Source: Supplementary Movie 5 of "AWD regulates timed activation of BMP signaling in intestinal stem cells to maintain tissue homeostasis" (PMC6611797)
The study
The authors work on intestinal stem cells (ISCs) in the midgut of adult female Drosophila. They feed flies the bacterium Ecc15 to damage the gut and study how the BMP type I receptor Thickveins (Tkv) is controlled in ISCs during the response, including the part played by AWD, a nucleoside diphosphate kinase.

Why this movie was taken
It is one of a set of live recordings comparing ISCs with normal, raised or reduced AWD, with or without infection. Here ISCs overexpress awd together with Tkv-GFP for 6 days, and the flies were fed Ecc15 for 20 hours before dissection. The intestine was imaged ex vivo in low-melting agarose and insect medium by confocal microscopy (40× objective). Green is Tkv-GFP, the tagged receptor, expressed in ISCs; red is LysoTracker, a dye for acidic compartments, used to mark lysosomes. Single panel; one frame every 30 s for about 30 min; printed clock in minutes:seconds. No scale bar is given.

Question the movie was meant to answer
With extra AWD and after infection, where is Tkv-GFP in ISCs, how does it behave over time, and how does it relate to the LysoTracker signal?

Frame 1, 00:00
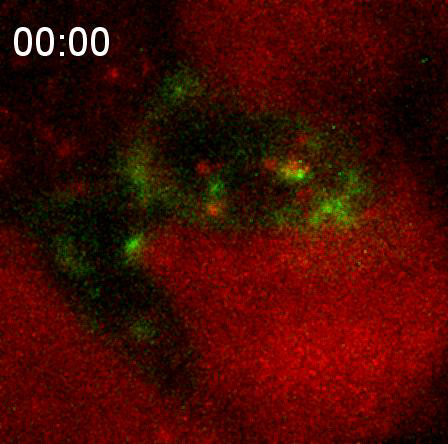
The cells carrying Tkv-GFP are intestinal stem cells, small basal progenitors wedged between much larger cells, probably enterocytes. Tkv senses BMP ligands such as Dpp; other work links this signalling to ISC self-renewal and to restraint of ISC proliferation, though whether the restraint acts within the ISC is debated (PMC3948108). Receptor at the surface can signal, be endocytosed and recycled, or be sorted through late endosomes to lysosomes. AWD works with dynamin, probably by supplying GTP, and extra AWD speeds internalisation of other receptors (PMC10713741); it is also needed for early endosomes to mature (PMC3937027). Extra AWD might therefore push Tkv inward, onward, or both. The movie tests where the receptor then goes.

Two adjoining cells, one broad and one elongated, appear to express Tkv-GFP, with dark interiors that are probably nuclei. The receptor is not confined to a continuous surface outline: it sits in patches near the cell edges and in compact internal spots, consistent with an endosomal pool. In the broad cell, one bright spot partly overlaps LysoTracker and another abuts an acidic spot, whereas the brightest spot in the elongated cell lacks a clear acidic partner. Some receptor is therefore probably at or near lysosomes, though acid can quench GFP and hide more. LysoTracker is diffuse in the large neighbours along both ISCs, so it does not mark individual lysosomes there; only the dim region beyond the broad cell's nucleus holds discrete spots. One frame cannot show direction of traffic.

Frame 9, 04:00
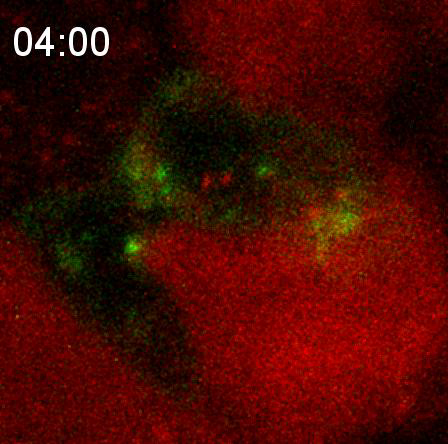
The broad ISC is moving its internal Tkv-GFP and acidic compartments quickly, and their contacts are brief. Within the first two minutes, receptor spots sit against or partly overlap LysoTracker spots in several places. By 03:30 two acidic spots lie together near the cell centre without detectable Tkv-GFP, while receptor spots gather beside the cell's edge nearest the elongated ISC. At 04:00 another receptor spot has little LysoTracker. This fits endosomes that repeatedly meet lysosomes, but fusion is not shown: spots change too much in 30 s to follow individually, and some may leave the focal plane. Loss of overlap could therefore mean separation, quenching or degradation.

The receptor patch at the broad cell's far end persists but changes shape, extending along the neighbouring cell, perhaps as the ISC's margin shifts. In contrast, the elongated ISC's bright spot barely moves and still lacks a distinct acidic partner, suggesting a tethered endosome or a stable membrane cluster. Receptor mobility thus differs between compartments.

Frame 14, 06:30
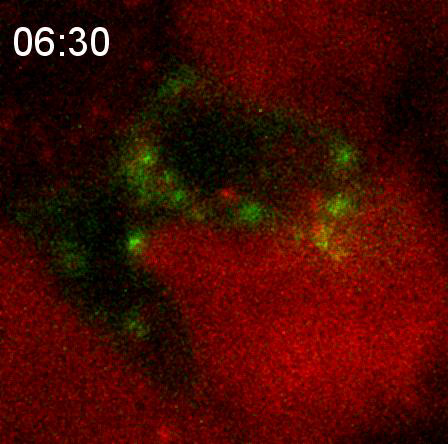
The broad ISC now holds Tkv-GFP in a larger, steadier body beside an acidic compartment, without clear mixing. At 05:00 two receptor spots lie below the nucleus; by 05:30 there is a single broader body, which persists through 06:30. Endosome fusion could produce this, but clustering, or one spot leaving focus, would look similar. The two central acidic spots also draw together by 04:30 and appear as one compact spot by 06:00. It stays close to the receptor body, perhaps tethered, but keeps a distinct signal, so delivery of receptor into it is not shown. This pairing tempers the earlier view that contacts are always brief.

At the cell's far end, the receptor patch briefly looks ring-like, then resolves into several foci with LysoTracker spots alongside, suggesting a cluster of endosomes and lysosomes rather than plain membrane. The elongated ISC's bright spot remains anchored, while a fainter one becomes clearer along its flank.

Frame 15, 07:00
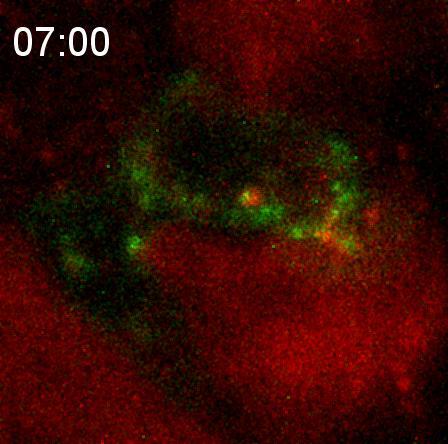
The broad ISC appears to have Tkv-GFP directly on an acidic compartment below its nucleus, but a change of focal plane arrives with it. At 06:30 a LysoTracker spot sat apart from the receptor body; by 07:00 a brighter acidic spot lies above a broader receptor patch, with a small receptor focus overlapping one side. In the same 30 s the diffuse LysoTracker of all the surrounding large cells drops at once, by roughly 8 to 27%, and discrete acidic spots come into view beyond the cell's far end. The new overlap, and the spreading of the receptor body, may therefore show a different depth of the cell rather than movement. Docking or early delivery remains possible, but the overlap is lopsided and full mixing is not shown.

At the cell's far end, receptor foci line up in a branching chain around a brighter acidic spot. This supports a mixed endosome–lysosome cluster, whether it has just assembled or was already there at this depth.

The elongated ISC keeps its anchored spot, so the plane has not left the cells. Its lower flank spot fades, most simply because it is now out of focus.

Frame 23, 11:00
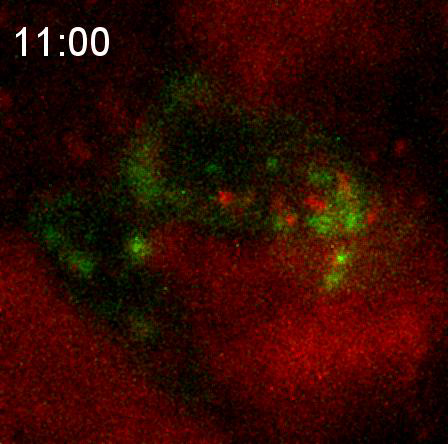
The broad ISC is concentrating Tkv-GFP among lysosomes at its far end while the receptor body below the nucleus dwindles. That body breaks into faint foci after 07:30 and is nearly gone by 11:00, through dispersal, focus loss, transport or degradation. The acidic compartment above it has no receptor focus on it at 07:30 or 08:30, touches a receptor spot at 10:30 and is nearly bare again at 11:00. If the 07:00 overlap was real contact rather than superposition, it was transient docking rather than progressive delivery, though acid quenching could hide GFP inside.

At the far end, the branching chain gathers by 09:00 into receptor bodies around an acidic core, with substantial overlap, then loosens by 11:00 into separate receptor and acidic spots. Meanwhile, receptor foci move out across the neighbour, probably within a thin ISC extension; their mixed signal may simply be the neighbour's diffuse LysoTracker.

The elongated ISC's anchored spot persists. Its upper flank foci brighten and draw out into a short chain, while the lower flank spot stays dim, so that spot's fate is unresolved.

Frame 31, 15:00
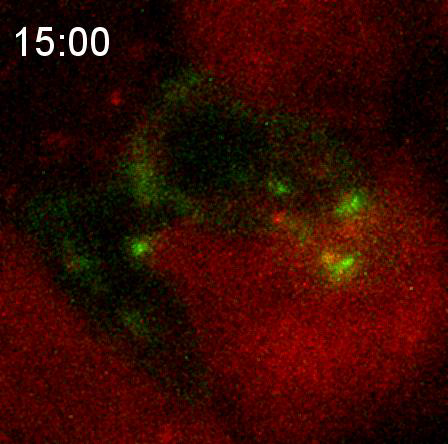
The broad ISC is gathering Tkv-GFP into fewer, more compact bodies at its far end, and one now carries an acidic compartment on its flank. The crowded cluster thins after 11:30, while the foci in the probable extension draw together into one bright body by 13:00. Endosome clustering or fusion would explain this, though part of the cluster may have left focus. At 14:30 this body looks briefly ring-like with LysoTracker at its edge, and at 15:00 a mixed spot sits beside a brighter receptor-rich part. This discrete partner makes the neighbour's diffuse dye a less complete explanation for the mixed signal than I suggested, and fits docking or partial delivery to a lysosome.

The acidic spot below the nucleus is gone by 11:30; it may have joined the one nearer the far end, which stays largely receptor-free even with Tkv-GFP nearby. Proximity alone therefore does not produce visible mixing. The elongated ISC's anchored spot persists.

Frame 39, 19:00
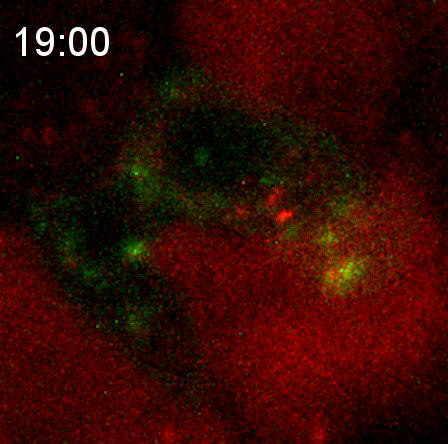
The broad ISC now keeps most of its bright Tkv-GFP in one far-end body that holds an acidic compartment within or beside it. The body stretches at 16:30 and is compact and receptor-rich at 17:00; in every frame from 16:30 to 19:00 a LysoTracker spot stands out above the neighbour's diffuse dye, usually off-centre from the brightest receptor, as a streak through the body at 18:30. This company lasts longer than the earlier dockings, but the mixing does not increase over these minutes. Sustained docking or small exchanges would fit; tightly packed separate vesicles would look the same.

The other far-end receptor body dims and loosens from 15:30, brightens again at 16:30, then thins, so dispersal or focus explains it better than steady degradation. A compact, acid-free receptor spot near the nucleus, bright at 15:30, is gone by 16:00; so abrupt a loss suggests movement out of the plane. The elongated ISC's anchored spot persists, so bleaching alone is unlikely.

Meanwhile, the acidic signal nearer the nucleus appears as a pair at 16:00, one spot at 16:30, two elongated compartments at 17:00 and several spots by 19:00, through separation or arrivals from other planes. They carry little detectable Tkv-GFP, so the receptor visibly associates with only some acidic compartments.

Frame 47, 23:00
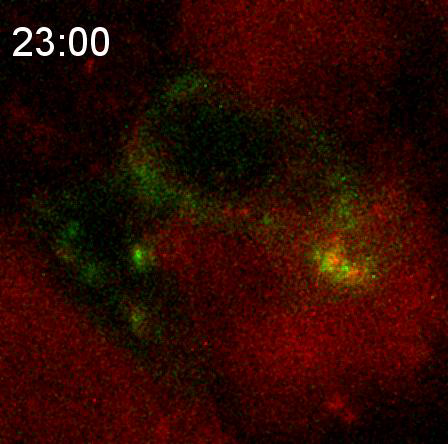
The broad ISC keeps its main Tkv-GFP pool in the far-end body, and acidic compartments seem to gather into it. LysoTracker in the body is weak at 20:00 to 20:30, when the receptor forms two lobes. A discrete acidic spot is back at its edge at 21:00 and lies within it as it elongates at 21:30; by 22:30 to 23:00 two acidic spots sit between bright receptor foci. This repeated remodelling favours a cluster of endosomes and lysosomes, perhaps exchanging cargo, over one steadily acidifying organelle. Receptor remains bright, so wholesale degradation is not evident, although arriving receptor could offset losses.

Nearer the nucleus, two acidic compartments are apart by 20:30, one toward the elongated ISC. The other keeps its distance from the far-end body through 21:30, then an acidic spot on the same path closes more than half the gap by 23:00. It is probably travelling to the cluster, but 30 s sampling and focus cannot prove it is one compartment.

The elongated ISC's anchored spot stays bright. As the enterocyte beside it loses diffuse dye, a faint LysoTracker signal becomes distinguishable at the spot, so it is acid-poor rather than clearly acid-free. Its upper flank foci surround a small acidic spot, so this cell's receptor does not wholly avoid acidic compartments.

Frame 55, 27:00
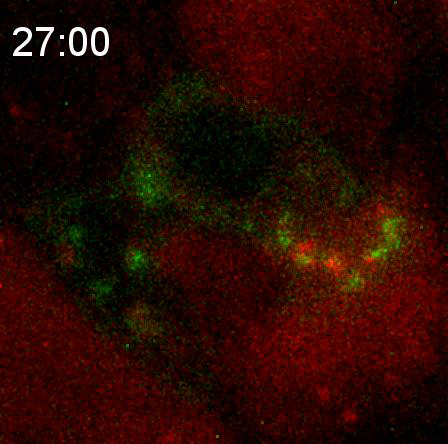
The broad ISC brings Tkv-GFP and acid together, then unpacks them into a string of separate compartments. From 23:30 to 24:30 LysoTracker sits on or against the brightest receptor foci, the closest coincidence of the two so far, which fits docking, partial delivery or tight packing. By 25:00 the receptor has split into distinct groups with acid between or beside them, and from 26:00 to 27:00 the two signals coincide no more than chance would give, alternating along a curved chain that reaches back toward the nucleus. Motor-driven transport along microtubules, or spreading within a thin cell margin, could produce this; a focal shift may contribute.

Because even the strongest overlap comes apart within about two minutes, it was probably close packing or reversible docking rather than completed delivery. Touching edges still allow transfer of some receptor. Individual foci are dimmer than the packed body, but total receptor at the far end does not fall, so degradation is not shown.

The elongated ISC's anchored spot persists. On its upper flank the acidic spot has brightened while receptor around it has thinned. Slow delivery to a lysosome would do this, but receptor foci shifting along the flank would too. Its lowest focus remains faintly mixed.

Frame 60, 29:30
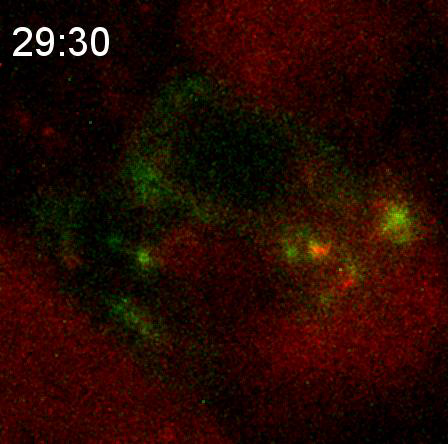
The broad ISC is splitting its chain into two groups, a receptor-rich body at the far tip and a mixed receptor-lysosome cluster nearer the nucleus. Acidic compartments line up between receptor foci at 27:30 to 28:00, then by 28:30 concentrate in a bright spot overlapped by Tkv-GFP. That overlap persists through 29:30 but stays lopsided, with a separate receptor spot beside it, so docking or partial delivery fits better than complete mixing. Meanwhile the tip foci, loose at 28:30, round up by 29:00 into one body with little distinct acid, probably by reclustering, so packing is reversible within minutes.

The elongated ISC's anchored spot persists, about a third dimmer than at the start, with the same faint LysoTracker as before; that signal drops out at 27:00 to 27:30 and returns, so it is not progressive acidification. Receptor is now sparse around the bright acidic spot on the upper flank, while the lower foci draw into a streak, which makes redistribution along the cell a real alternative to degradation.

Overall, Tkv-GFP remains largely in mobile internal compartments that repeatedly meet lysosomes. The total receptor signal in and around the broad cell stays within about 10% across the recording, so no net clearance is visible.

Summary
Tkv is a BMP receptor that can be internalised into endosomes, then recycled or delivered to lysosomes. AWD probably favours internalisation by supplying GTP to dynamin. From 00:00, two adjoining ISCs hold Tkv-GFP in internal spots and edge patches rather than a continuous outline. The broad ISC remodels its receptor compartments within minutes. A body below the nucleus forms by 05:30, lies beside an acidic compartment, and is nearly gone by 11:00; a focal step at 07:00 complicates this stretch. Receptor then concentrates at the far end in a body that has an acidic partner from 14:30. Receptor and LysoTracker coincide most closely from 23:30 to 24:30, then come apart by 26:00 into an alternating chain, so that overlap was probably reversible docking or close packing. By 29:30 a receptor-rich body sits at the far tip, apart from a mixed cluster nearer the nucleus. The elongated ISC keeps one nearly stationary, acid-poor spot throughout, about a third dimmer at the end.

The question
Partly answered. With extra AWD after infection, much of the bright Tkv-GFP appears internal, in mobile compartments that repeatedly meet LysoTracker-positive ones and overlap them incompletely (15:00, 24:00, 29:30). Other receptor is separate from distinct acid (06:30, 15:30). Contact with lysosomes is well supported, but delivery and degradation are not shown: total receptor signal around the broad cell barely changes. In the infected movie with normal AWD, by contrast, two receptor bodies in one ISC become acid-dominated in place between about 14:30 and 19:30, losing more than half their GFP, far more than that cell as a whole. That is what delivery might look like, and no body in the broad ISC here does it. In the uninfected extra-AWD movie, overlap is also partial and lopsided. With one field per condition these differences cannot be assigned to AWD or infection. There is no membrane marker, acid may hide GFP, and single-plane-like views every 30 s cannot establish fusion or direction.

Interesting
First, the broad ISC keeps a diffuse receptor patch on its side facing the elongated ISC, while its mobile compartments come to gather at the opposite end. This could reflect polarised membrane and endosomal pools. I am fairly sure of the pattern, but not its cause. Membrane and Rab5 markers in z-stacks, with microtubule disruption, would test it.

Second, receptor foci reach across the neighbour, beyond the far-end patch seen at the start. The cell may be extending a process, or foci may simply enter focus, since the plane changed at 07:00. Confidence is low; a membrane reporter in infected and uninfected guts would test it.

Third, the elongated ISC's anchored spot persists while the broad ISC's compartments reorganise. It could be a tethered endosome or a contact-site receptor cluster. A bright, long-lived, acid-free spot also appears in the uninfected movie with normal AWD, so such stability need not depend on extra AWD or infection. On the same cell's upper flank, an acidic spot brightens over the half hour as receptor there falls by nearly half, the best candidate here for slow delivery, though receptor may just have moved along the cell. Photobleaching recovery, an acid-resistant tag on Tkv and junction markers would distinguish these.

